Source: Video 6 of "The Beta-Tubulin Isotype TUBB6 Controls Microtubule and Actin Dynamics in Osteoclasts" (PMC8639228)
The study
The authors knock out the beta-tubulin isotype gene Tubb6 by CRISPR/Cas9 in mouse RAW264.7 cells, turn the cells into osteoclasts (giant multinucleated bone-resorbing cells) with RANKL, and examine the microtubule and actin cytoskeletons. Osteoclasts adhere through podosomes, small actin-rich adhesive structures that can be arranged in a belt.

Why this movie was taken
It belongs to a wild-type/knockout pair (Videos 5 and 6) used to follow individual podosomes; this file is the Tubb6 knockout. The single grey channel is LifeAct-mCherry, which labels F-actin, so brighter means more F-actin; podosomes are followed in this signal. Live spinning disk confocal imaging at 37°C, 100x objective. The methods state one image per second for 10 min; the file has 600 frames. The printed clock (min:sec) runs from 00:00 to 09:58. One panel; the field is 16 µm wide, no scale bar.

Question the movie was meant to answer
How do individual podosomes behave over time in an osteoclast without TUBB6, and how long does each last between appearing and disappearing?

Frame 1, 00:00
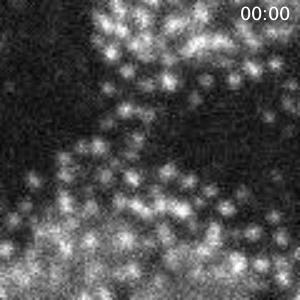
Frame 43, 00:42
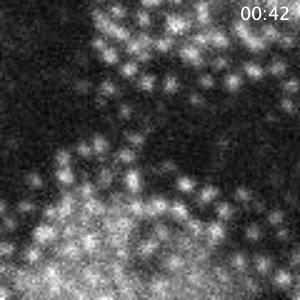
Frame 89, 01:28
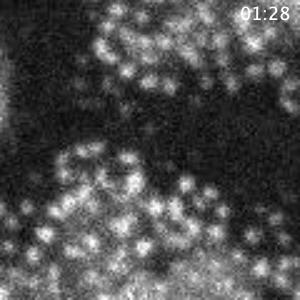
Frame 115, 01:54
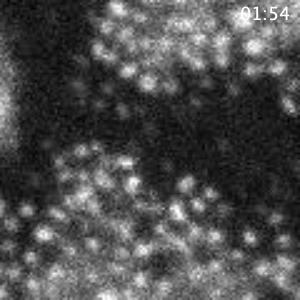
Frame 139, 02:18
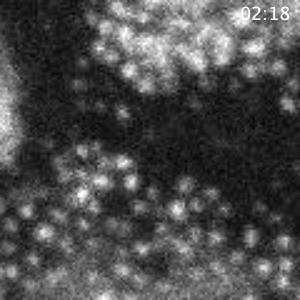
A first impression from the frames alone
One podosome site stays occupied for almost the whole recording. Frames: a compact F-actin core sits at this site in every contact-sheet panel from about 00:00 to 09:58. It is dim at first, clearer from about 01:25, bright and elongated around 07:07-07:58, then round to the end. It drifts only about a micron over ten minutes. The notes follow it only in pieces and cap lifespans at 'more than four minutes'. Knowledge: the notes cite 1-5 min as a typical podosome life. Inference: either a very stable podosome subclass coexists with cores that come and go in a minute, or one adhesion site is re-nucleated repeatedly. An average lifetime would hide both. The elongated phase could conceal a hand-over to a neighbour.

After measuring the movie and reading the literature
A podosome site never empties for ten minutes
One actin-rich adhesion site in an osteoclast lacking Tubb6 stays occupied for a whole ten-minute movie, but it changes from one round spot to an elongated or double one about four minutes in, so it cannot be called a single long-lived podosome, and similar sites occur in the normal-cell movie.

Podosomes are actin cores that an osteoclast usually builds and dismantles within minutes. The first reader noticed a site at the left of this Tubb6-knockout film that seemed occupied for all ten minutes, and asked whether it was one stable podosome or a site used repeatedly.

The occupation is real. Tracking joins the site from first frame to last under every setting tried. Its brightness above its surroundings never falls below 63 grey levels, against about 5 in empty cytoplasm. Mirror-splicing the detections removes every full-length track, and no frame in the file is repeated. Part of the one-micron drift is shared with a neighbouring podosome.

Whether it is one podosome cannot be settled. For four minutes the site is mostly a single round spot; one time bin in twelve looks double. After that sixteen of eighteen do. At frame 421 a separate spot appears about half a micrometre away, then joins, and the site ends two-lobed. I lean towards an adjacent core joining and perhaps replacing the first. Two results weaken this. The same test calls 48% of ordinary knockout cores and 38% of wild-type cores double, and the site's fastest shift is no greater than that of other long-lived sites. One elongating core is nearly as likely. Actin alone, at this resolution, cannot show which; the cause is untested.

Persistent occupation is not peculiar to this site or to the knockout. Under strict linking there are four full-length sites here and eleven in the wild-type film. Three wild-type cores remain round, bright and almost always single for ten minutes; a fourth I first counted dims too far to include. A separate stable class is not needed for the knockout: one exponential lifetime with the paper's mean predicts about five full-length cores. Wild type exceeds that prediction, though crowding may join different cores.

The paper timed appearance to disappearance by hand: 3.31 minutes in knockout, 2.5 in wild type, with longest plotted values near 7.8 and 6.5 minutes. A podosome present throughout a film cannot enter that measure. This is a sampling caveat from one movie per genotype, not a refutation.

The idea has precedent. In dendritic cells, lasting integrin arrays host successive cores, about 17% in the same place and more directly adjacent. On bone, human osteoclast cores appear stable for thirty minutes. What remains new is small: one osteoclast site on glass that never goes dark while its core changes shape and gains a neighbour. Imaging vinculin or integrin with actin would decide.

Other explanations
1. One stable core that elongates, with a neighbour merging at f421-480 (about 40%). For: no gap; the site's shift is ordinary; elongation is common in other cores; three WT cores stay single and bright for 600 s. Against: the fitted-component shift and lasting two-lobed ending.
2. Complete disappearance and re-formation on the same spot (about 5%). Against: minimum 63 above surround v 4.9 background.
3. Tracker, drift or repeated-frame artefact (under 5%). Against: splice null 0, no duplicates, montage and kymograph.
4. Two lifetime classes: not established. Two exponentials beat one by AIC in both genotypes (-6 to -46 KO, -38 to -82 WT), but broken tracks in haze can cause this. One exponential at the paper's KO mean (199 s) predicts 4.75 tracked full-length cores against 4 observed; at 150 s for WT, 2.6 against 11. A narrower distribution (gamma shape 3) predicts 0.3 and 0. A single memoryless turnover suffices for KO; WT exceeds it, but crowding can join different cores.

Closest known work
Nearest: PMC4179490 (opened), dendritic cells. LifeAct cores last 196 +/- 23 s while beta2-integrin arrays persist and host repeated cores; about 17% of sites regain a core in the same place and more form directly adjacent. Same: a site outlasting a core, adjacent successors. Differs: cell type, integrin imaged. Left as new: in osteoclasts on glass the site examined never goes dark, and the successor, if it is one, overlaps the first core.
PMC9255968 (opened): human osteoclast sealing zone on bone; cores appear stable for at least 30 min with oscillating actin. Differs: bone and sealing zone.
PMC3457939 (opened): cites average podosome life span 1-5 min.
PMC5765046 (abstract only): fission of whole rosettes.
PMC1779809, PMC5979552, PMC3037472 (opened): nothing on individual osteoclast core lifetimes in the passages read. PMC5070766 and PMC5550915 (opened): no match for life span. Destaing 2003 (PMC149981) unavailable.

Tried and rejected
Duplicate frames in this file (none). Field drift as the cause. Chance linking. Vanish-and-return. Free-width BIC for two cores: changes sign at f341-411, preferring one core in several bins, and over-counts correlated pixels. Fixed-width two-core fit as proof of hand-over: rejected, since it fires on 48% of KO and 38% of WT control cores. Unusual jump at hand-over: not supported at whole-site level (4.1 px, range 3.1-6.6). My earlier count of four single WT cores: reduced to three, because (19,98) dims to amplitude 39 against a median of 101 and nearly disappears in the montage. Genotype difference: Kaplan-Meier medians about equal (KO 72-92 s, WT 68-84 s); one movie each with broken tracks, so no claim. First deconvolution script failed, rerun in a check.

